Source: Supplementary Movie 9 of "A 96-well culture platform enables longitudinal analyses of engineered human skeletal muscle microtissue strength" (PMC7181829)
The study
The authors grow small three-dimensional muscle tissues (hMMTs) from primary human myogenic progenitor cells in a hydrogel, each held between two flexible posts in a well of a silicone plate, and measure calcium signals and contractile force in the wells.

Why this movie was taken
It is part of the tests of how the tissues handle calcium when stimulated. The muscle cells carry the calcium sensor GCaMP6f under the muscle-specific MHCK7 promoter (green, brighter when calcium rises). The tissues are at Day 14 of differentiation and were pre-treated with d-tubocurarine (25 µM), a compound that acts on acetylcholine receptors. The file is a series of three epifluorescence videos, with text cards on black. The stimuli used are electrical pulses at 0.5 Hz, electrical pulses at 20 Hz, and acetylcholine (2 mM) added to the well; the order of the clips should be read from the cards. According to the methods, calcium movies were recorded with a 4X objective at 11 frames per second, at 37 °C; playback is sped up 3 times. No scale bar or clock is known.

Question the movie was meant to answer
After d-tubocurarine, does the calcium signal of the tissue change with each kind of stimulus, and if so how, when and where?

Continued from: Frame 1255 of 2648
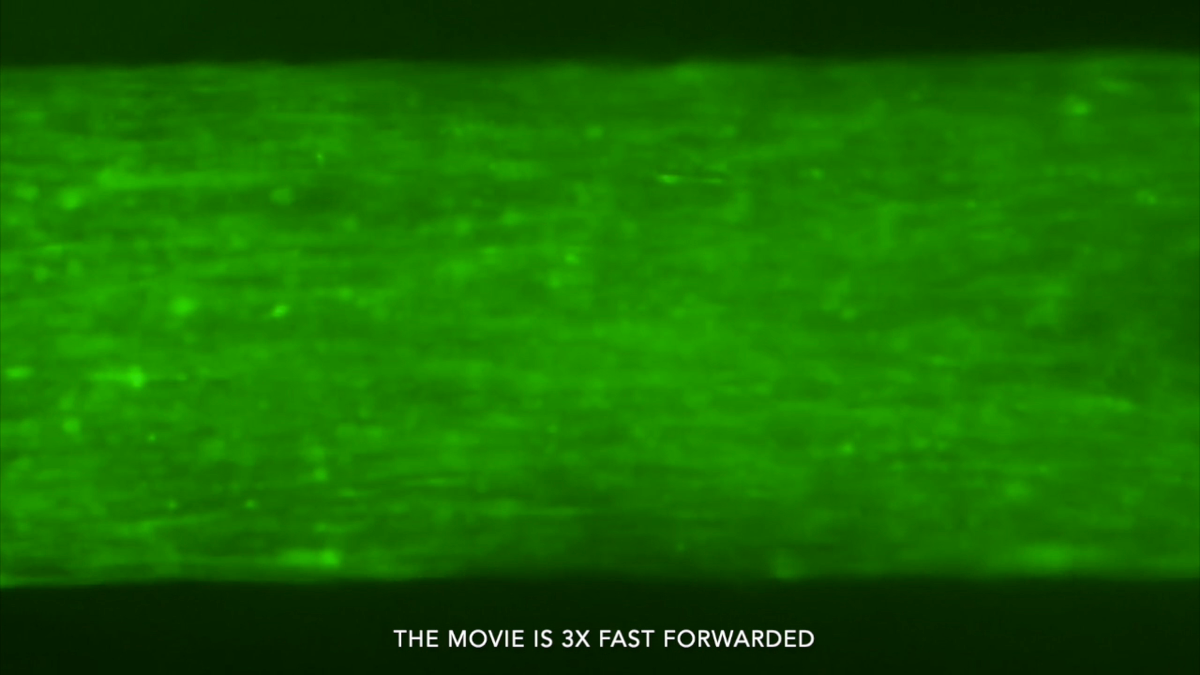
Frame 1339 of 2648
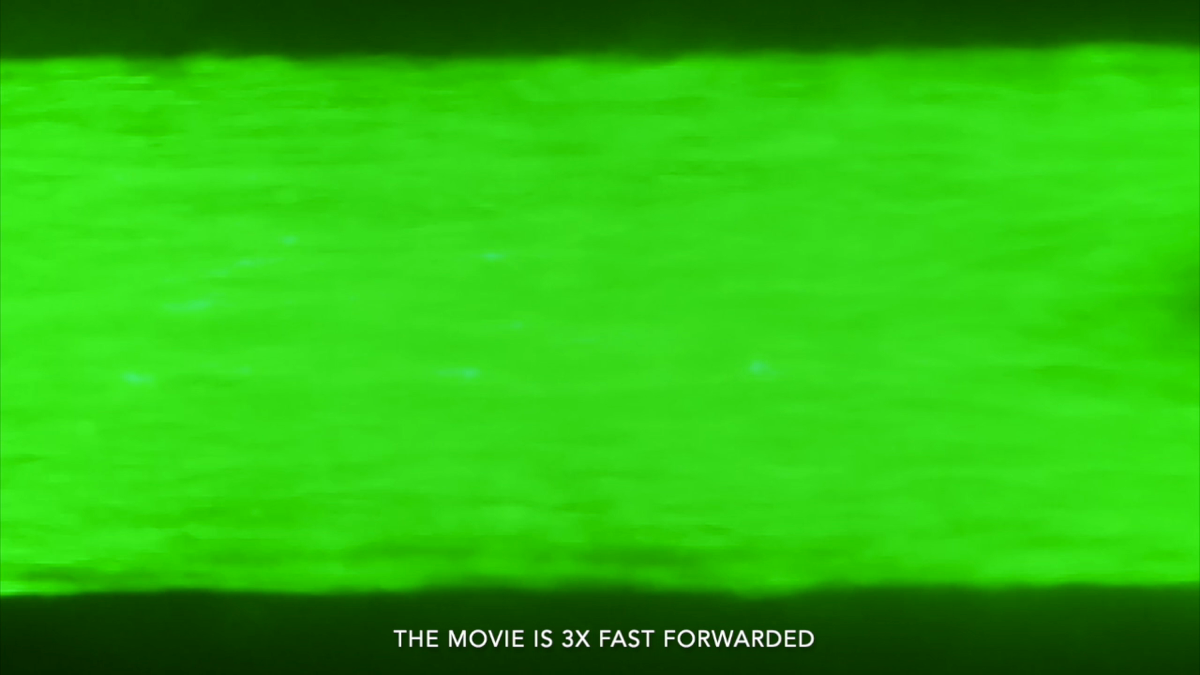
The myotubes finish clearing calcium, rest, and then release it across the whole strip a fourth time. GCaMP6f drifts slightly lower and levels off, which confirms that the extra glow in my last note was unfinished clearance rather than a raised resting level. The new jump is again complete between two sampled views, as expected if a 20 Hz train excites the sarcolemmas directly despite d-tubocurarine. Only a few small spots clip, but this is the start of the response, so it does not show a weaker release.

The dark patch is already back at the same end of the strip, and the margins have moved outward. Shortening has therefore begun with the calcium rise, which strengthens the case for contraction.

During the rest, one short, curved cell brightens, fades and brightens again while its neighbours stay dim. It probably generates its own calcium oscillations, independent of the field pulses.

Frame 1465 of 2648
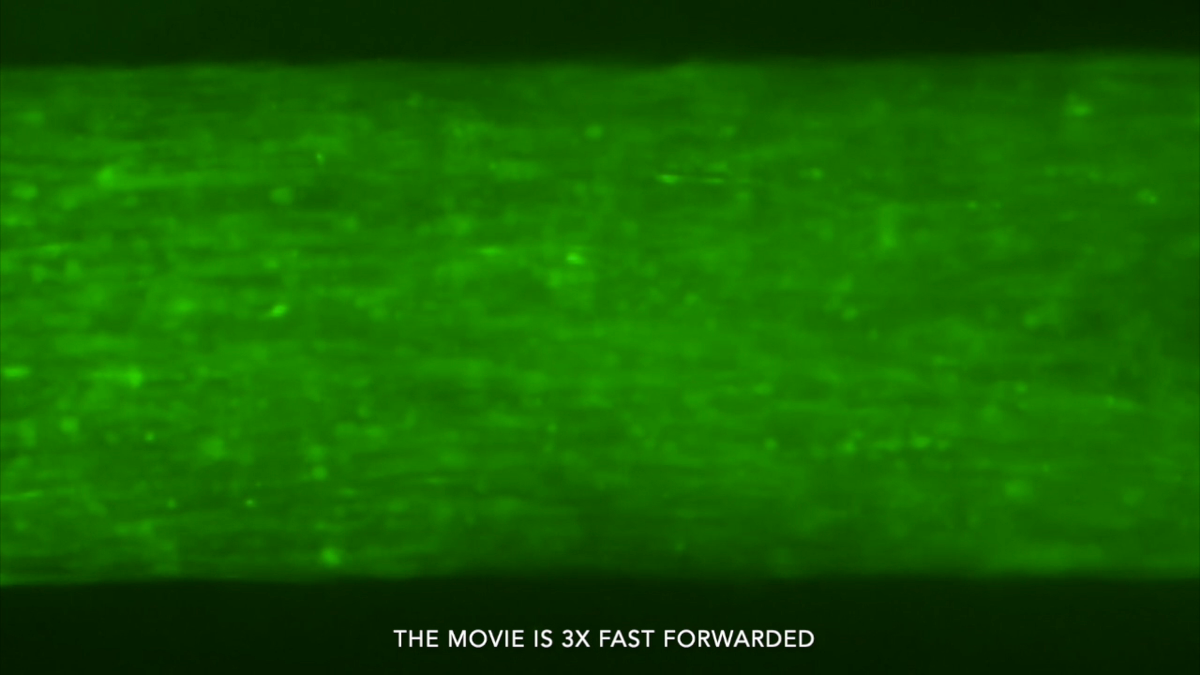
The myotubes complete a fourth release-hold-clear cycle, and the few saturated spots at its start were indeed just the early rise. GCaMP6f builds until many fibres saturate, then holds with only a slight retreat of the saturated patches, as expected if 20 Hz release through RyR1 keeps pace with SERCA uptake. The response is still strong under d-tubocurarine, but the slow run-down continues: the unclipped halo beside the strip now rises about 13% less than in the first train. Less releasable calcium, sensor bleaching or a weaker contraction are all possible.

Shortening also builds after the initial calcium jump: the ends of the view keep drawing together, to about 6% of their separation, and the strip widens slightly. As calcium clears, the ends move apart and the margins draw in, consistent with relaxation. GCaMP6f drops steeply, then barely drifts, suggesting that release has stopped and the tissue is near rest.

In the quiet tissue, the short curved cell glows, then fades as a spot beside it brightens. This could be a neighbouring cell firing separately or calcium moving within one cell; the blur cannot distinguish them.

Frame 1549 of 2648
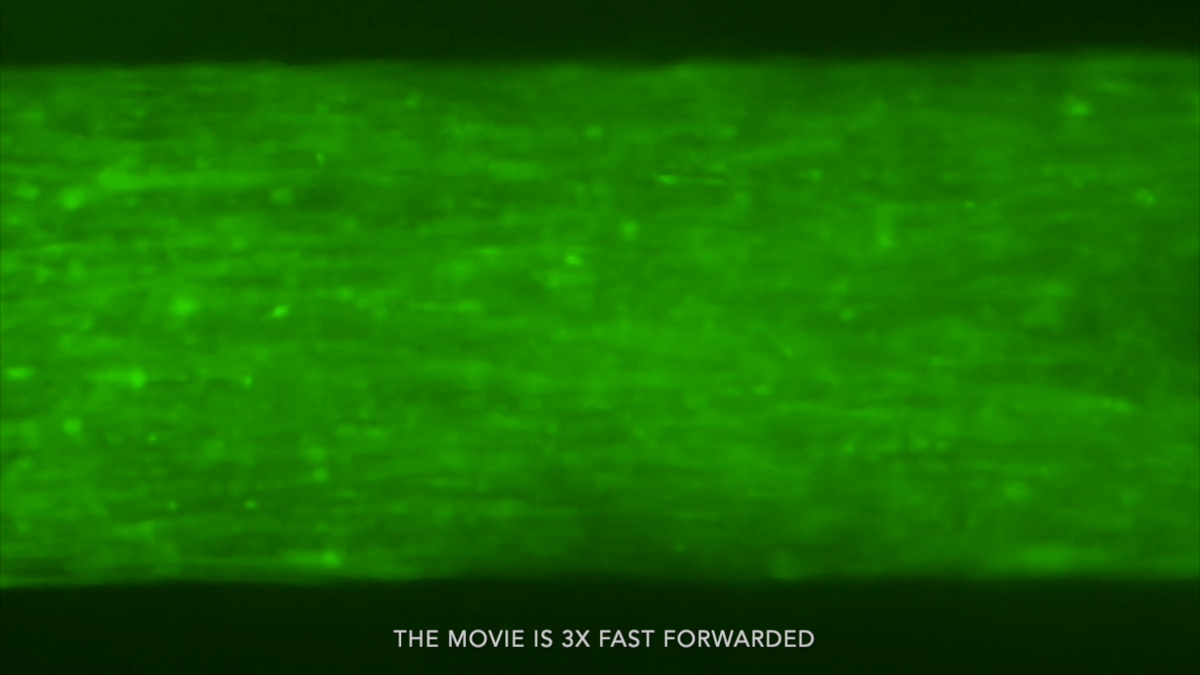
The myotubes go through a fifth release-hold-clear cycle, so 20 Hz excitation still recruits the whole visible strip under d-tubocurarine. GCaMP6f jumps across the strip, builds slightly until the same few fibres saturate, and holds. Those saturated patches then shrink just before a steep fall, repeating the small sag or early decay seen before. Over the five trains the peak has drifted down: the unclipped halo beside the strip rises about 16% less than at first and fewer fibres saturate. The present glow is a little above the level before this train, which again probably reflects unfinished clearance by SERCA.

The tissue shortens through the plateau and relaxes together with the fall in calcium signal: when GCaMP6f is at an intermediate level, the ends of the view have already moved a good part of the way back, and the margins are settling inward. Any delay from calcium leaving troponin or from cross-bridge detachment is shorter than these pictures can resolve, and slow GCaMP6f decay would hide part of it.

Between trains, one thin myotube profile has dimmed while a round cell nearby has brightened, consistent with independent activity in small cells.

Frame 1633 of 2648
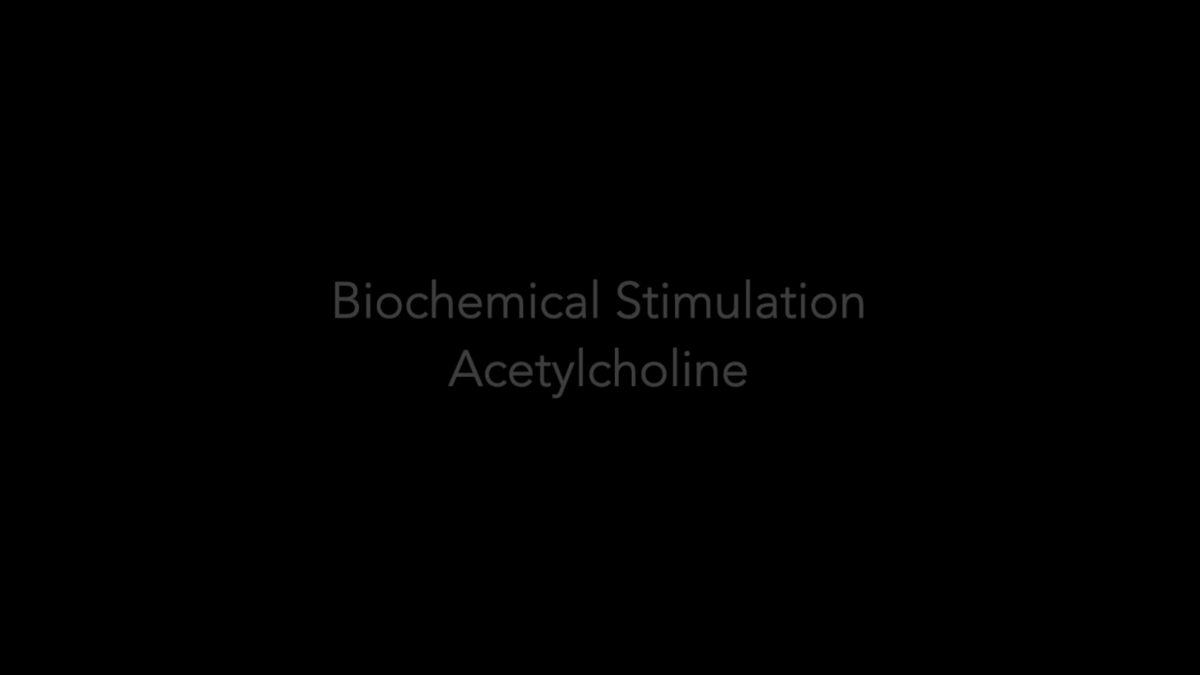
The myotubes finish clearing calcium and rest, confirming that the slight extra glow in my last note was unfinished SERCA uptake. GCaMP6f drifts down a little, then levels off without another tissue-wide surge. After five trains, the tissue therefore returns to a quiet state rather than holding calcium high. A few small cells still act alone: one lights briefly and fades, a thin profile loses its bright spot, and another cell later glows and dims while its neighbours stay unchanged.

The acetylcholine card now begins the receptor test. The electrical clips showed that excitation, release and clearance work under d-tubocurarine, so a missing or weak response would point to the nicotinic receptors, provided the acetylcholine reaches the cells. Because it must diffuse into the strip, any response that escapes the block should probably start less synchronously than the pulses and could fade as receptors desensitise. Scattered flickers alone would not count, since they occur without acetylcholine.

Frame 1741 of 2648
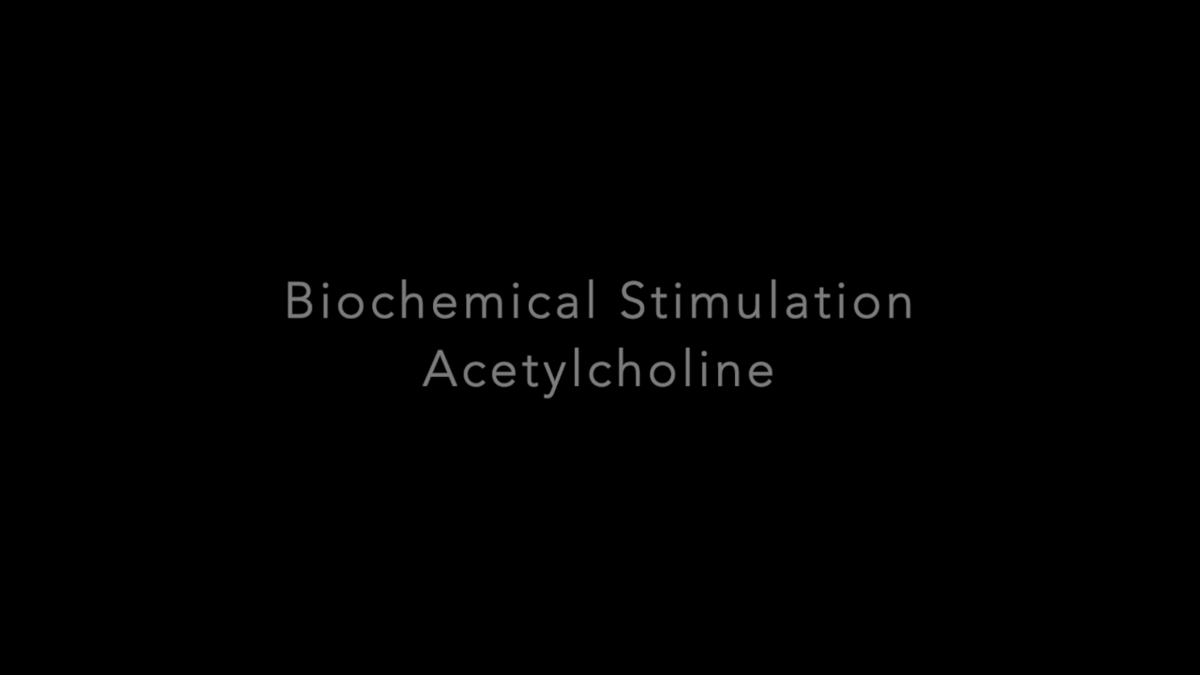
The muscle tissue is out of view for this whole interval, with only the acetylcholine card shown, so there is no new evidence about its calcium. The last observed state remains quiet myotubes with a few small cells active on their own.

One point matters for reading the next clip. Aneural myotubes usually carry nicotinic receptors spread along the sarcolemma as well as in clusters, so acetylcholine that got past d-tubocurarine could depolarise a fibre at many places. If that depolarisation reached threshold, Nav1.4 channels would carry it along the fibre, and Cav1.1 and RyR1 would release calcium just as with the pulses. A partial block would therefore probably leave some fibres firing and others silent, rather than dimming all of them equally. Adding liquid to the well can also shift the tissue or its focus, so movement without a GCaMP6f rise would not show receptor activation.

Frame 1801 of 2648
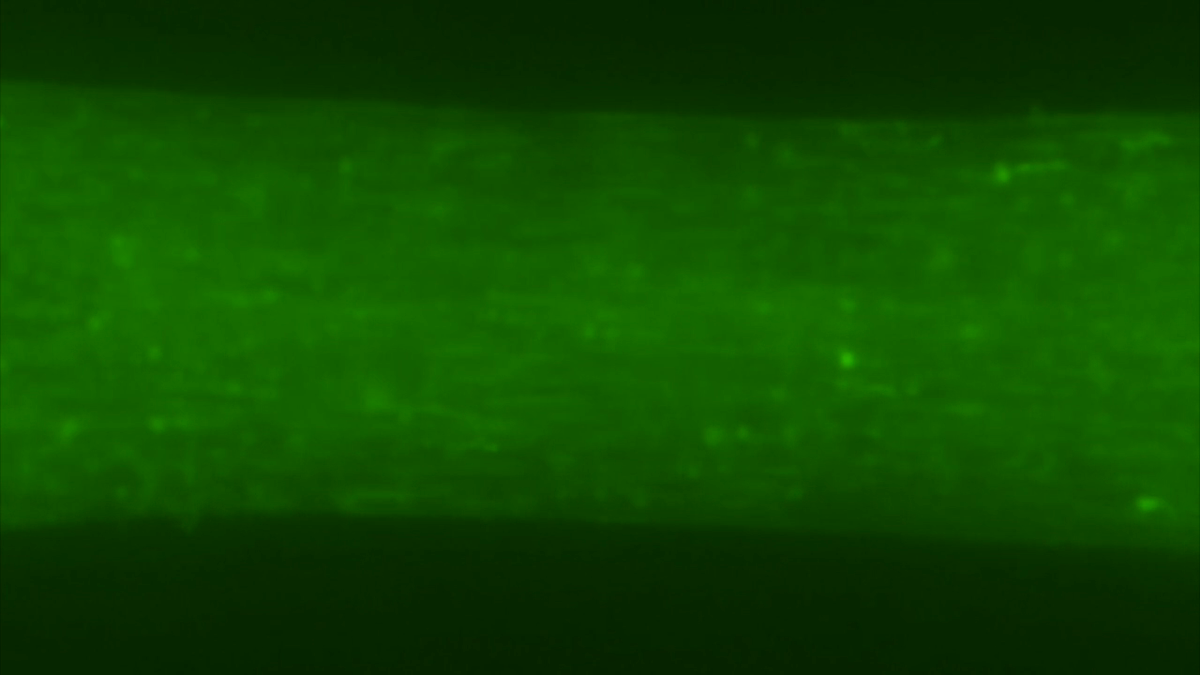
The myotubes are quiet as the acetylcholine clip begins: GCaMP6f keeps a moderate, even glow across the strip, with no spreading or tissue-wide rise and no shift of the margins that would suggest shortening. The strip is narrower here and its cells do not match those of the earlier clips, so this is another region or another tissue. No caption has yet marked the addition of acetylcholine, so this is probably the baseline before it arrives and cannot be counted as a block by d-tubocurarine.

One thin, elongated cell at the strip's edge is already bright at the start and fades steadily until it nearly matches its surroundings, while the myotubes beside it stay unchanged. The cell is probably clearing calcium after a spontaneous release, like the isolated small cells seen between electrical trains. A response to acetylcholine should recruit more than this one cell, and should brighten it rather than let it fade. The glow is slightly lower by the current frame, but so is the cell-free background, so resting calcium need not have fallen.

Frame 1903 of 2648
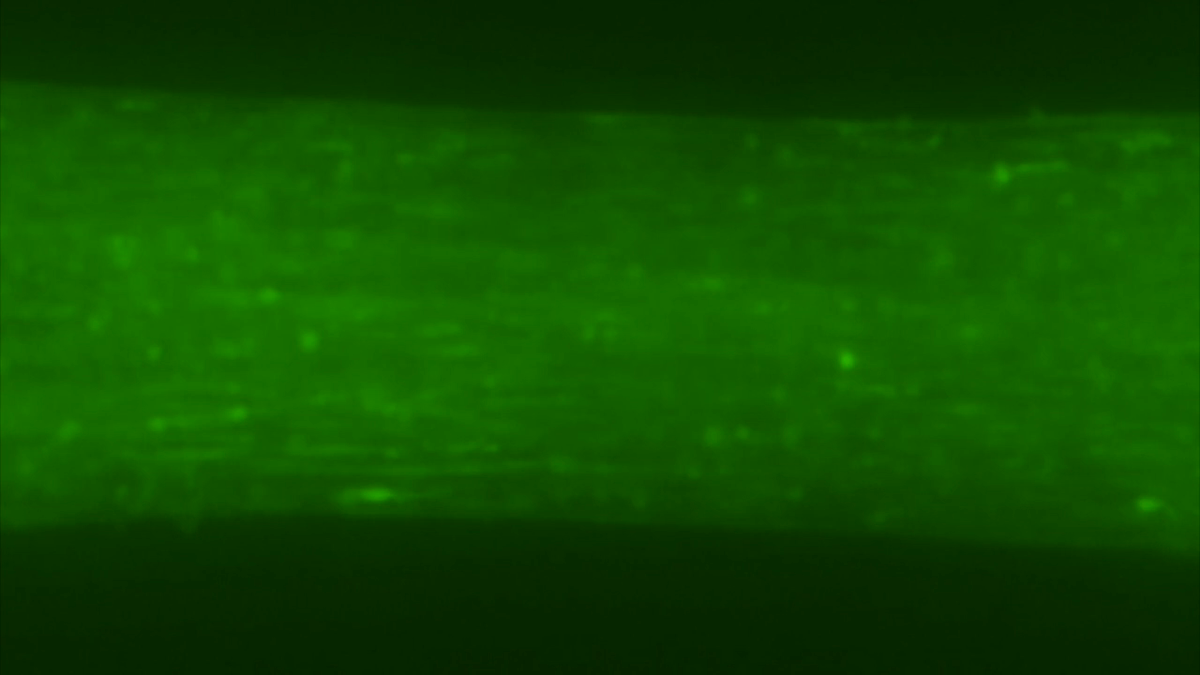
Some myotubes begin to raise calcium shortly after acetylcholine is added, while most of the strip stays at its resting glow. A caption marks the addition. GCaMP6f stays flat through the caption and for about 20 frames after it. Thin, lengthwise fibres and a few small round cells then brighten together across one half of the strip, most distinctly toward one margin, while the other half hardly changes.

This delayed, patchy rise is much weaker than the responses to electrical pulses in the earlier clips. It fits acetylcholine diffusing in and displacing d-tubocurarine from enough nicotinic receptors to excite only some fibres. Uneven arrival or receptor density could explain the location. The margins and a round cell that was bright before the addition hold their place, so a focus shift is less likely, and no contraction is evident.

An elongated cell at that margin, probably the one that faded before, was already brightening as the caption appeared and before any fibre responded, so its activity may be spontaneous. Later views must show whether recruitment spreads.

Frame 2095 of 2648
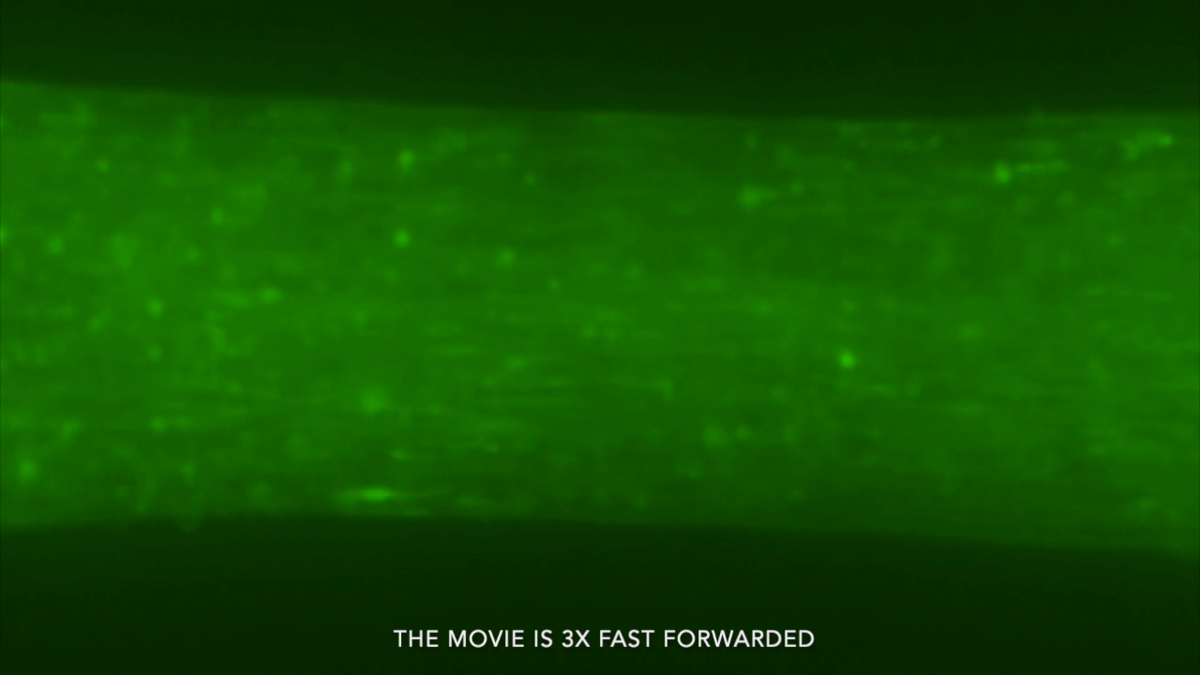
The acetylcholine response stays small but does not end: it peaks soon after onset in one half of the strip, then settles to a weak, lasting rise. Recruitment first goes further there, with more small cells and short, thin fibres brightening. The thin fibres then dim over the following views, yet the half keeps most of its average gain at the current frame. The other half brightens slightly and later, with few distinct fibres. A general glow that came and went also lit the cell-free background, so that part is not calcium. The tissue does not shift, so there is no visible shortening.

Most myotubes therefore probably stay below firing threshold under d-tubocurarine. A brief release cleared by SERCA, with receptor desensitisation preventing more, would explain the fading fibres. The lasting rise could be calcium entering through receptors that acetylcholine partly wins from the drug, or slow clearance; a disturbance from adding liquid cannot be excluded.

Several small round cells that lit up stay bright, while others flash and fade, and one round cell that was bright before the addition dims. The lasting ones are probably unfused or immature muscle cells with slow clearance or continuing entry.

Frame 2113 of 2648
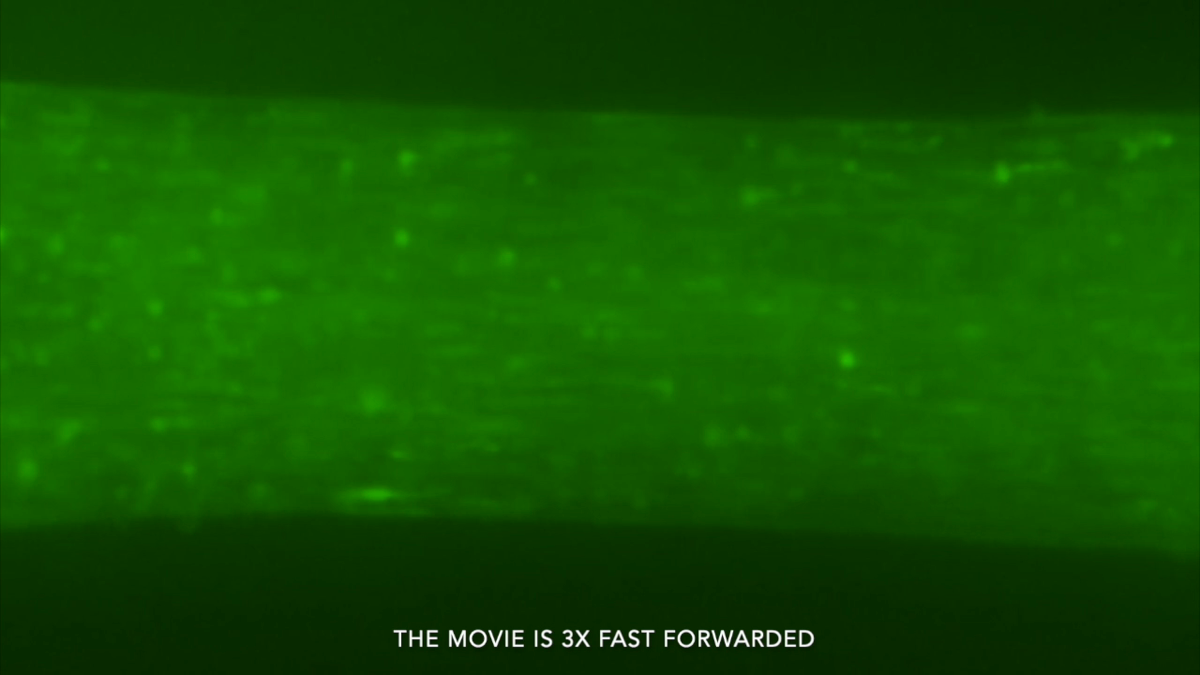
The weak calcium rise after acetylcholine holds across this short interval: no new fibre group brightens, no tissue-wide surge follows, and the strip's margins hold still. A response this small fits d-tubocurarine, and perhaps receptor desensitisation, keeping most fibres below threshold. The interval is too short to rule out later recruitment.

The clearest change is a single small round cell near the margin, in the half that responded least. It brightens early in the interval and is still visible at the end, while the fibres beside it do not follow. The same spot had flashed and faded before, so it probably cycles its own calcium release. It could still be a late acetylcholine effect, but similar isolated flickers occurred between electrical trains without acetylcholine.

The small round cells recruited earlier remain bright with little decay, consistent with slow clearance or continuing calcium entry. The lift in glow at one end also lights the cell-free background, so it does not report calcium.

